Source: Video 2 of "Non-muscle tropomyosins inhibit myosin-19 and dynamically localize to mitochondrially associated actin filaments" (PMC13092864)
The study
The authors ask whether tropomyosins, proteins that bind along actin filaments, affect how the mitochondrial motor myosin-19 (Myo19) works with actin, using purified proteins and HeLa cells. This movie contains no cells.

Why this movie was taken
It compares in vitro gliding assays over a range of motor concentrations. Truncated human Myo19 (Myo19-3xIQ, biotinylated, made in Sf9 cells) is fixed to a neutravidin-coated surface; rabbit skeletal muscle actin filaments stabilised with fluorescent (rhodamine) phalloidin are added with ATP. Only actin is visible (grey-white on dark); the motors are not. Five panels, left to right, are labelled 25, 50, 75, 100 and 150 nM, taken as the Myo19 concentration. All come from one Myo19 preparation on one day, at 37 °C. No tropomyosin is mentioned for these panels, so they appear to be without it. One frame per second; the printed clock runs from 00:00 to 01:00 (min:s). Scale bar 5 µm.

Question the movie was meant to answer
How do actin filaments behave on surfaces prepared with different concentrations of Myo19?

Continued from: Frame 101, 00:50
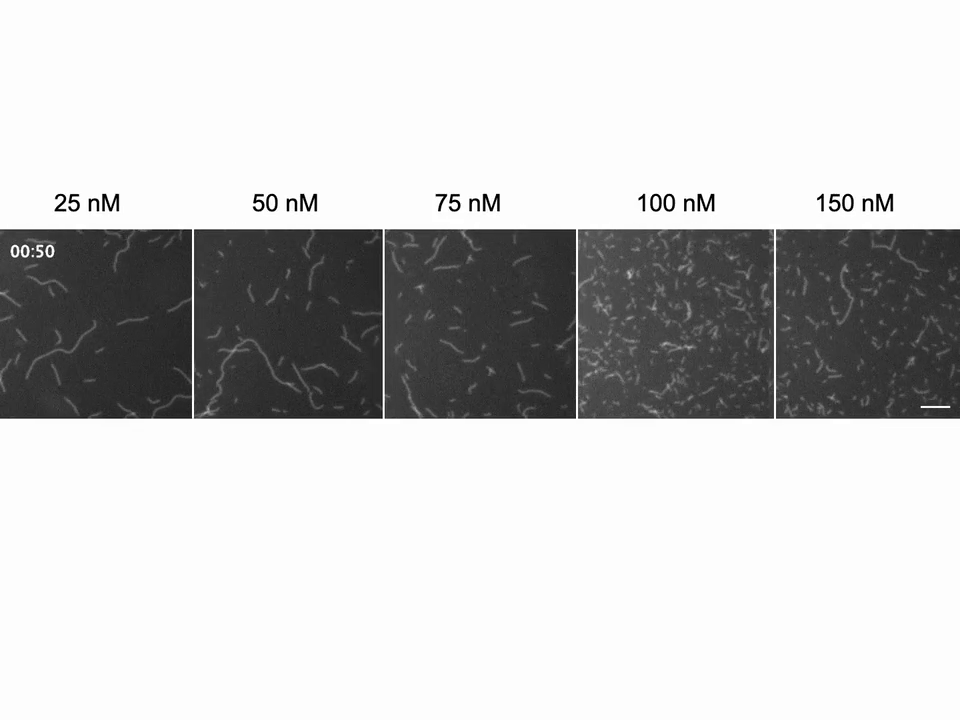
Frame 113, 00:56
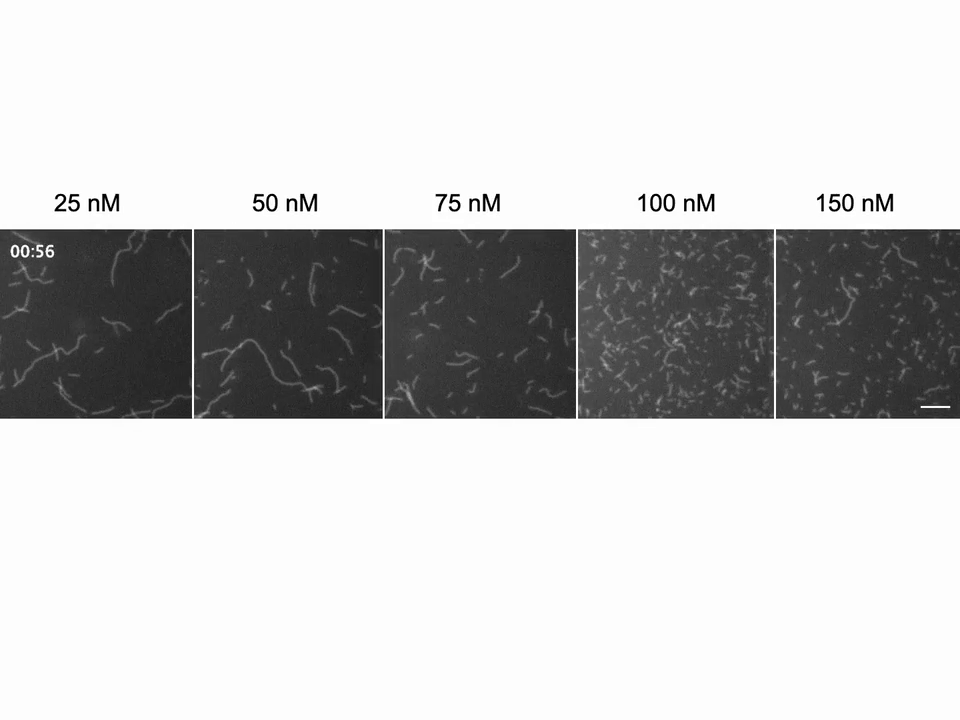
Myo19 heads tear the long 50 nM filament that forms the arch. At about 00:51 its left leg parts at a kink in the stretch that had become wavy, and the two new ends slide past each other. The leg had the brightness of a single filament at that spot beforehand, and both pieces keep moving the same way up the old track at roughly 0.4–0.5 µm/s, as one severed filament should. The rear piece, about 4 µm long, also draws away from a separate filament that had been following over its tail, so by 00:56 the leg is in three parts. Uneven driving probably compressed the leg until it buckled and broke, as described for skeletal myosin (PMC4995457).

Elsewhere gliding is undiminished, so ATP does not yet appear limiting. At 25 nM, the long filament shifts both ends about 3 µm in 6 s (roughly 0.5 µm/s), and a blurred strand touches a neighbour at 00:56 without yet being held along its length. At 75 nM, filaments converge into crossings and a star-shaped cluster.

The 150 nM arc turns its front through a corner and advances about 2 µm while its upper end withdraws as far. At 100 nM, bunched streaks disperse and new ones form.

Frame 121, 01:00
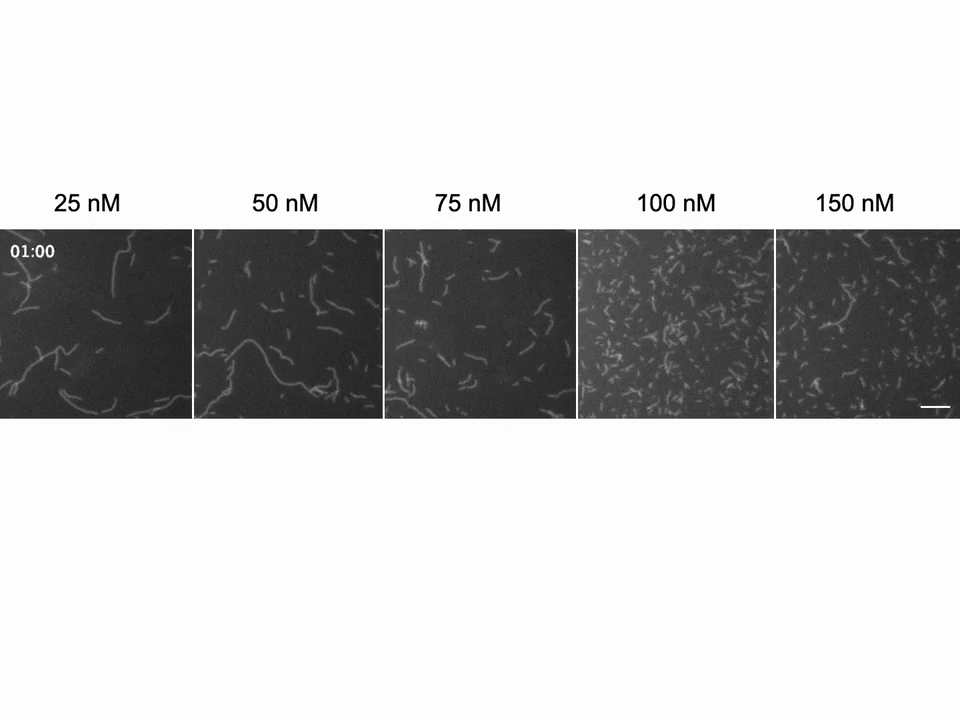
Myo19 heads are still driving actin on all five surfaces as the minute ends. At 25 nM, a long upper filament pushes its lower end about 2 µm down its track in 4 s (roughly 0.45 µm/s), and the blurred strand that touched a neighbour at 00:56 has left again without being captured. At 75 nM, a closely paired set of filaments slides apart, and a long filament extends out of the star-shaped cluster, confirming that these were crossings.

At 50 nM, a wavy strand seems to fill the arch's left leg again, but it is the severed rear piece and the filament following it, which close up end to end as both glide along the same track. No new actin is needed to explain it, and the pieces probably have not rejoined.

The 150 nM arc's lower end advances another 1.5 µm (roughly 0.4 µm/s).

Speeds have held steady within each panel for the whole minute, at about 0.45–0.53 µm/s on 25–75 nM surfaces but 0.35 µm/s at 100 nM and 0.39 µm/s at 150 nM. The short filaments at 100 and 150 nM were present from the start and have not become more numerous or shorter, so most of that difference arose before recording. Breakage, selective capture and actin loading can all contribute.

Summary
Myo19 heads fixed to the surface bind actin, swing their lever arms and release as they hydrolyse ATP, so many heads together push each filament along. Actin is already held on all five surfaces at 00:00 and is gliding by 00:04. Within each panel the speed holds steady until 01:00, so ATP probably did not become limiting.

Filaments bend, follow their own tracks and cross independently. The 75 nM hook opens into an X by 00:31, and the 25 nM arc separates from about 00:45 into parts travelling in opposite directions, so these apparent joins were overlaps. Loosely held actin is also caught, at 75 nM by about 00:07 and 00:15 and at 150 nM between 00:20 and 00:22. Filaments are also torn: a long one at 150 nM parts at a sharp bend at 00:19, and the long one at 50 nM parts in a wavy stretch at 00:51. In both, the pieces keep gliding the same way. A 100 nM filament probably broke at 00:10–00:11.

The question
Filaments glide at every Myo19 concentration, but not equally fast. Isolated filaments typically move at 0.45, 0.47 and 0.53 µm/s at 25, 50 and 75 nM, and at 0.35 and 0.39 µm/s at 100 and 150 nM. More motor therefore causes no stall and no acceleration, but the two densest surfaces are slower by roughly a quarter. Known speed for this construct with added calmodulin is about 0.36 µm/s (PMC9929473).

Filament number and length differ more. About 10–35 filaments or clusters are visible per frame at 25–75 nM, against about 120 at 100 nM and 87 at 150 nM, where typical length is only about 1.2 µm. These values stay flat for the whole minute. The authors' description of this video attributes the short filaments to shredding by abundant motors. The movie shows that breakage happens, but mostly not when the short filaments arose. Total visible actin is also about 2.5 times higher at 100 nM and 1.6 times higher at 150 nM than on the sparse surfaces; breakage alone would not add actin, so greater capture or loading must contribute. One field per concentration, from one preparation, cannot establish a dose response, and 100 nM is more extreme than 150 nM.

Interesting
1. Breaks occur where filaments are already bent or buckled: at a Z-bend at 150 nM and in a wavy leg at 50 nM, so shredding is not confined to the densest surfaces. In skeletal myosin, strained heads break actin by buckling and length falls with motor density (PMC4995457). Confidence is high that filaments parted, moderate for strain as the cause. Recording from the moment of ATP addition, with sparse two-colour actin, would show whether breaks per micrometre rise with motor density.

2. Filaments are slower on the two densest surfaces. Kinetic work suggests Myo19 heads stay bound for much of their cycle (PMC9929473), so extra heads could act as drag; crowded actin or more inactive heads are alternatives. Confidence is good for the difference in these fields, low for the cause. Repeat fields, measured bound motor and equal actin loading would test it.

3. Most apparent joins are overlaps, but direction of travel tells the two cases apart: overlapping filaments at 25 nM part in opposite directions, whereas the severed pieces at 50 and 150 nM keep going the same way. Confidence is high for these examples. Polarity-marked actin would settle the ambiguous cases.

